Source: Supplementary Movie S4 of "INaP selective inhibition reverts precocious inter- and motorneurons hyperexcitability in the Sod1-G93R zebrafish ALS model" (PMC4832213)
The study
The authors use stable transgenic zebrafish over-expressing either wild-type Sod1 (wtSod1) or Sod1 carrying the ALS-linked G93R mutation (mSod1), with non-transgenic siblings as controls (Ctrl). They examine motor nerves, neuromuscular junctions, muscle and behaviour from embryo to adult.

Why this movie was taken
It belongs to the set (Movies S3 to S5) cited for the touch-evoked response test at 48 hours post-fertilization. The embryo is mounted dorsal side up in low-melting-point agarose, the agarose behind the yolk ball is removed, and the trunk is touched above the yolk ball with the tip of a microloader (probably the dark rod in the first frame). Single panel, transmitted light through a stereomicroscope, room temperature, no fluorescent marker. The methods give 45 frames per second; the file has 50 frames, with no printed clock or scale bar. The genotype is not labelled: it may be Ctrl, wtSod1 or mSod1.

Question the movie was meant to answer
How does the embryo move when touched, how far does its tail bend, and how long does the response last?

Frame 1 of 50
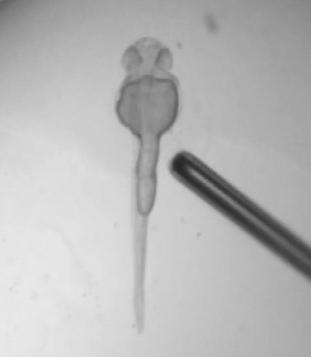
The system is the touch-escape circuit of a two-day-old zebrafish embryo. From other work, touch on the trunk skin excites Rohon-Beard sensory neurons in the dorsal spinal cord, whose signal reaches spinal interneurons and hindbrain reticulospinal cells such as the Mauthner neuron. Motor neurons on one side then fire nearly together and release acetylcholine onto the segmented trunk muscle. The notochord resists shortening, so one-sided contraction bends the body instead. Crossed glycinergic interneurons silence the opposite side, and alternation between the sides turns the first bend into swimming strokes.

The test reads the output of this whole chain. Mutant Sod1 could weaken it at the motor axon, neuromuscular junction or muscle, or alter excitability centrally, and bend size and duration alone cannot say which. The genotype here is unknown.

The circuit is at motor rest: the trunk and tail lie almost straight behind the yolk, with no bend to suggest that either side's muscle is contracting. The probe tip sits beside the yolk extension, with a visible gap to the body, so it has probably not yet touched the skin. The head and yolk are held by agarose, leaving the tail free to show the response.

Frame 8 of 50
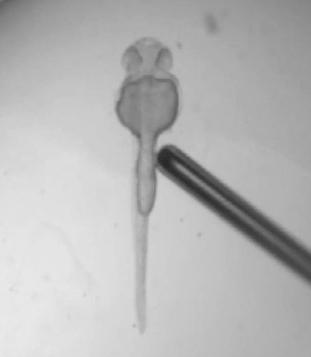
The embryo's skin is probably just receiving the touch, but the motor circuit has not yet produced a visible response. The probe closes the gap and reaches the edge of the flank just behind the yolk ball, apparently only in this last frame. The trunk beside it barely moves, so any push is light. The tail sways very slightly toward the probe's side, most at its tip, and this begins while the gap is still open. It is therefore probably not a reaction to touch; water displaced by the probe is a simpler cause, and no bend travels along the tail.

If contact has occurred, skin deformation should now be opening mechanosensitive channels in Rohon-Beard endings. In other work on zebrafish, the reflex from touch to first contraction takes roughly ten to a few tens of milliseconds, about one or two frames at 45 frames per second. A straight tail at contact therefore says nothing yet about motor weakness. The embryo made no spontaneous bend during the approach, but about 0.16 s is too short to show how often it moves on its own.

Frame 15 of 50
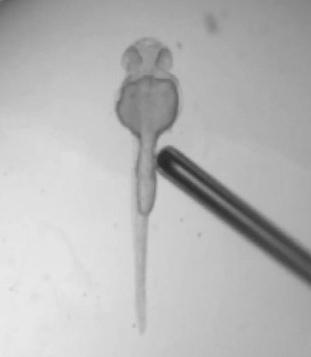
The escape circuit has not produced a visible response: the trunk and tail hold the same nearly straight posture throughout, with no bend or twitch, although the probe rests at or against the flank. If the file keeps the 45 frames per second of the methods, this lasts about 155 ms, well beyond the usual touch-to-contraction delay. The contact at frame 8 was therefore probably not an effective stimulus.

The probe eases back slightly after frame 8 and then only creeps forward, so the skin is probably not being indented quickly. In Xenopus tadpoles, Rohon-Beard neurons adapt rapidly and signal the onset of a push better than a steady one; if the zebrafish cells behave alike, a slow or grazing contact could evoke too few spikes. Work on zebrafish larvae fits a need for numbers: exciting several Rohon-Beard cells together is what turns the body away from the stimulus (PMC4904276). The tip might also lie slightly above or below the flank without touching it, which this dorsal view cannot exclude. A failure in motor axon, synapse or muscle would look equally still, so this silence is not yet evidence of an mSod1 defect.

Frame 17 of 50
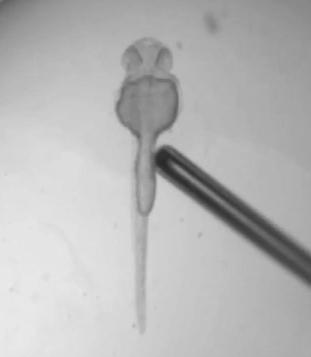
The probe now seems to press on the flank, so the touch receptors are probably getting a fresh stimulus, but the motor circuit has not answered visibly. The tip advances slightly over these two steps, and the trunk with its yolk extension gives way by a smaller amount in the same direction, while the tail tip stays put. A body that moves with the probe is more likely to be in contact with it, which weakens my earlier idea that the tip might lie above or below the skin.

The shift looks passive: it is confined to the pushed region and no bend develops along the tail, as one-sided muscle contraction would produce. Increasing indentation should recruit more Rohon-Beard endings than a steady touch. At 45 frames per second this push spans only about 45 ms, so a reflex could still be in transit, and the stillness does not yet indicate a weak motor output.

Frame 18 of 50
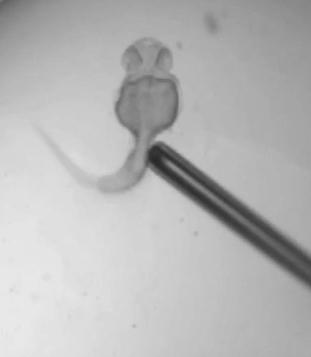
The escape circuit has fired. Muscle on the side opposite the probe has contracted strongly, swinging the tail away from the touch until its end points obliquely headward, roughly 135° from its resting line. Images mostly come in identical pairs, so at 45 frames per second this happened within about 44 ms of the last straight view.

In the same gap the probe advanced by about 40% of the trunk's width, nearly three times its previous step. The effective stimulus could be that advance or the smaller push just before it, and part of the advance may simply follow the trunk as it bends away. Neither could throw the tail this far passively, and the earlier stillness did not reflect failed motor output. In other work, Rohon-Beard neurons excite commissural interneurons (CoPAs), and the Mauthner axon also crosses the midline; either route would drive motor neurons opposite the touch while crossed inhibition quiets the touched side. In zebrafish larvae, the turn away evoked by several Rohon-Beard cells can run through spinal circuits alone (PMC4904276).

Curvature is concentrated around the yolk extension, while the fainter, straighter tail end is probably still being swept round, partly against water drag. Nerve, synapse and muscle can thus deliver one large bend, but this does not settle genotype or show whether output can be sustained.

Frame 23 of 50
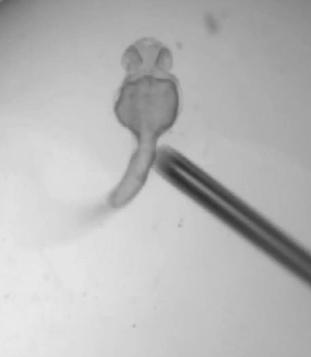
The spinal circuit has moved from the first bend into alternating contractions. After the bend away from the touch, muscle on the probe's side contracts and sweeps the tail under the probe, until its end shows beyond it pointing obliquely headward, a counterbend of broadly similar size. The tail then bends away again, less steeply, with its end blurred by motion. Both sides' motor axons, synapses and muscle can therefore drive large movements.

In other work, crossed glycinergic inhibition keeps one side quiet while the other fires, and rhythmic excitation sustains the strokes; that probably underlies this switching. By the last bend the probe has drawn back by roughly a trunk's width, so the movement probably no longer depends on continued pushing.

New views come about every 44 ms if the file runs at 45 frames per second, or every 22 ms if 45 new images were recorded each second and then doubled. The two bends away lie two views apart, about 89 ms on the first reading. Young larvae swim with tail beats mostly at 20 to 40 Hz (PMC7029186), so either beats are missed or the true intervals are shorter. The counterbend image shows the tail faintly on both sides, so it probably crossed within one exposure, and the smaller bend could be mid-stroke rather than weakening.

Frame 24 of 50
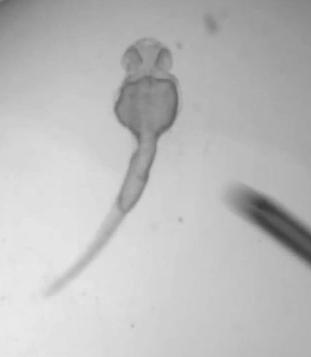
The bend away from the touch is easing. The tail still curves to that side, but the curve is shallower and more evenly spread, its end now about 55° from the resting line. The probe has pulled well clear of the flank, so nothing is pushing the tail there. The remaining bend must come from muscle tension still declining, weaker new contraction, or slow passive recoil of the notochord and stretched opposite muscle against water drag.

The tail is now sharp almost to its tip, so it moves much more slowly than in the previous view. It could be near a turning point or coasting as motor drive wanes. This fits a smaller stroke than the first two, but one slow image cannot separate weakening from a pause between beats.

About 130 ms after the first visible bend, the embryo has not returned to rest. Whether the spinal rhythm continues without touch, and so how long the response lasts, remains open, as does genotype.

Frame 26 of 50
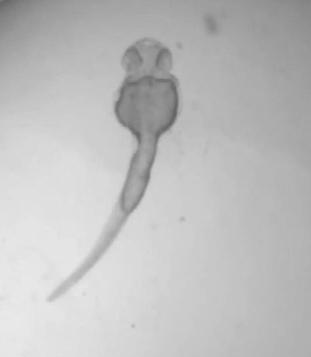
The escape circuit has probably stopped producing strong strokes, leaving the body to unbend slowly. The tail is still curved away from the touch, but its end has moved only a few degrees toward the resting line, and the yolk extension has shifted slightly the same way. Earlier strokes swept the tail across the midline in a similar interval of about 44 ms. The tail is now sharp to its tip, which favours waning drive over a mid-stroke view. A full beat between images could return it to nearly the same place, but two sharp, similar postures make that less likely.

Residual muscle tension or weak ongoing firing probably opposes elastic recoil of the notochord and stretched muscle, slowed by water drag. Flow from the withdrawing probe could contribute, since it has left the field. About 180 ms after the first visible bend, the embryo is still bent, so a pause cannot be told from the end of the response.

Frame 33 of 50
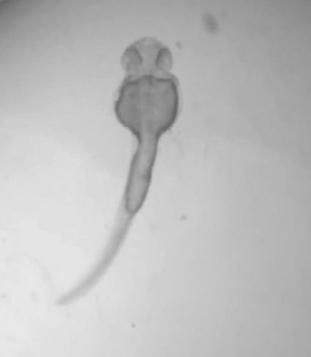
The body is still unbending toward rest, but the recovery is uneven. At first the embryo barely shifts. Within a single new view the yolk extension and mid-tail then jump toward the midline, and afterwards they move slowly again. The tail tip lags, so the rear tail ends more sharply curved and its end points more sideways: curvature has moved tailward rather than simply fading.

Pure elastic recoil should usually slow smoothly. One sudden step suggests that muscle opposite the probe let go of residual tension, or that muscle on the probe's side contracted weakly and briefly toward the front. The lagging tip need not mean active tone in the rear muscle. A faint strand in the medium now runs close to the tip and could be holding it back, and water drag would add to this. The softer tail outline fits movement but could also be tilting out of focus.

No stroke crosses the midline, so any remaining rhythmic drive is weak. About 330 ms after the first visible bend, the embryo is still not at rest, and genotype remains open.

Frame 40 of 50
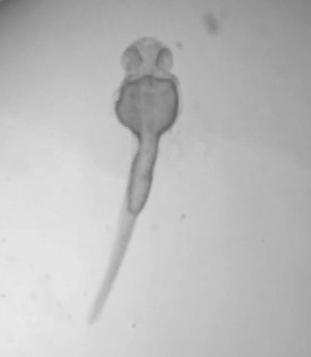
The tail is now giving up the bend that had collected in its rear half. The yolk extension shifts only slightly toward the midline, while the rear tail straightens and its end swings from roughly 60° to about 20° off the resting line. The front of the body had already recovered further, so the rear catches up late.

The cause may be mechanical rather than neural. The tip creeps at first, hooked, with a faint strand in the medium running right up to it. It then moves much faster in the last two steps and leaves the strand behind. A tip that is caught and slips free would turn smooth elastic recoil into a stall and a sudden swing. Late relaxation of muscle opposite the probe, or weak contraction on the probe's side, would look similar and cannot be excluded. A swimming wave is less likely: in other work, strokes at this age pass down the body in tens of milliseconds, whereas this took about 150 ms or more and has not crossed the midline.

About 490 ms after the first visible bend, a shallow bend remains near the yolk extension. The large strokes are long over, but rest has not been reached.

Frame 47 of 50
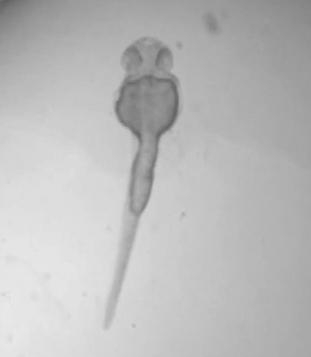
The trunk and tail are settling toward rest, and the spinal circuit is probably no longer driving strokes. The rear tail's end keeps drifting toward the midline, from about 20° to about 15° off the resting line. Each new view brings a smaller shift, while the yolk extension follows only slightly.

This slowing is what the notochord and stretched muscle should do as they unload against water drag. The tip is now clear of the strand in the medium, so the smooth slowing also fits the earlier stall having been a mechanical hold. Faint residual tone opposite the probe would look much the same and cannot be excluded.

About 640 ms after the first visible bend, a shallow bend remains around the yolk extension and no new stroke has appeared. The vigorous response thus lasted roughly 130 to 180 ms, followed by a far longer recovery. Such a short bout could reflect a brief stimulus, normal variation or a motor defect, so genotype remains open.

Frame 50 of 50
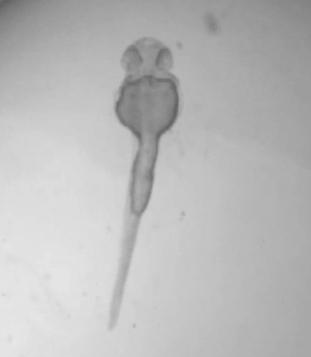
The embryo is still unbending passively, with no sign that the spinal circuit has restarted strokes. The rear tail's end drifts a little further toward the midline, from about 15° to 13° off the resting line, while the yolk extension hardly moves. The two small shifts are about equal, so the slowing I described at frame 47 does not clearly continue. Elastic recoil of the notochord and stretched muscle against water drag remains likely, though fading muscle tone could still set the pace.

The movie ends about 710 ms after the first visible bend, before full rest. The touch evoked a first bend of roughly 135°, a similar counterbend and a smaller third bend, all within about 130 to 180 ms. Motor nerve, synapse and muscle on both sides can thus produce strong movements, but one short bout cannot show whether sustained output is impaired, nor reveal the genotype without matched siblings.

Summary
Touch on the flank excites sensory neurons, probably Rohon-Beard cells. From other work, their signal reaches hindbrain and spinal interneurons, which drive motor neurons and trunk muscle on one side while crossed inhibition quiets the other. Times assume the file runs at 45 frames per second from the start; if 45 new images were recorded each second and then doubled, all times would be about half.

The embryo was at motor rest until about 0.36 s, although the probe probably reached its flank near 0.16 s. A slightly firmer push came just before the response, and a larger advance fell in the same unseen gap as the first bend. By 0.38 s, muscle opposite the probe had bent the tail about 135° away. The probe's side then contracted, giving a counterbend of similar size, and a smaller bend away followed by 0.49 s. Both sides' motor axons, synapses and muscle therefore produced strong movement.

From about 0.51 s the body unbent slowly and unevenly, front before rear, probably through muscle relaxation and elastic recoil of the notochord and stretched muscle against water drag. The tail tip probably also caught on a faint strand in the medium until near 0.85 s. At 1.09 s the tail end was still about 13° off its resting line.

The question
The movie answers partly. The embryo bends away from the touch, counterbends across the midline and bends away again. The first bend is at least about 135° (frame 18), the counterbend is broadly similar and the third is smaller (frames 19 to 23). Vigorous movement lasts roughly 130 to 180 ms (frames 18 to 26), or about half that on the other time base. Recovery continues past 700 ms (about 350 ms on that base), so total duration depends on whether it is counted, and its end is not shown (frames 27 to 50). Duplicated images give new views only about every 44 ms, so peak angles and beats may be missed. Genotype and any Sod1 effect cannot be inferred from this embryo.

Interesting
First, the embryo stayed still for about 200 ms of apparent contact, then responded around the time the probe pushed harder. Rapidly adapting touch neurons or a need to excite several at once (PMC4904276) could explain this. Confidence is low, because contact is uncertain from above and the largest advance cannot be ordered against the first bend. Calibrated pushes with calcium imaging of Rohon-Beard neurons would test it.

Second, the front of the body recovered before the rear, with a sudden step at frame 30 and a late swing of the tail end at frames 38 to 40. The late swing probably reflects the tip slipping off the strand, since the strand stays behind as the tip leaves. The earlier step is unexplained; release of lingering tone or a weak contraction are possible. Muscle recordings at several segments, compared with passive release in paralysed embryos in clear medium, would separate tone from mechanics.

Third, strong strokes ended after only about three visible bends. A brief stimulus, head restraint, early loss of central drive or synaptic fatigue could each do this, and unseen beats could make the bout richer than it looks. The slow return is not peculiar to this embryo: embryos in Movies S3 and S5, also without a genotype label, sweep both ways and then unbend gradually. Confidence in any one cause is low. High-speed filming with paired motor neuron and muscle recordings, in genotyped siblings given matched touches, would show where output stops.

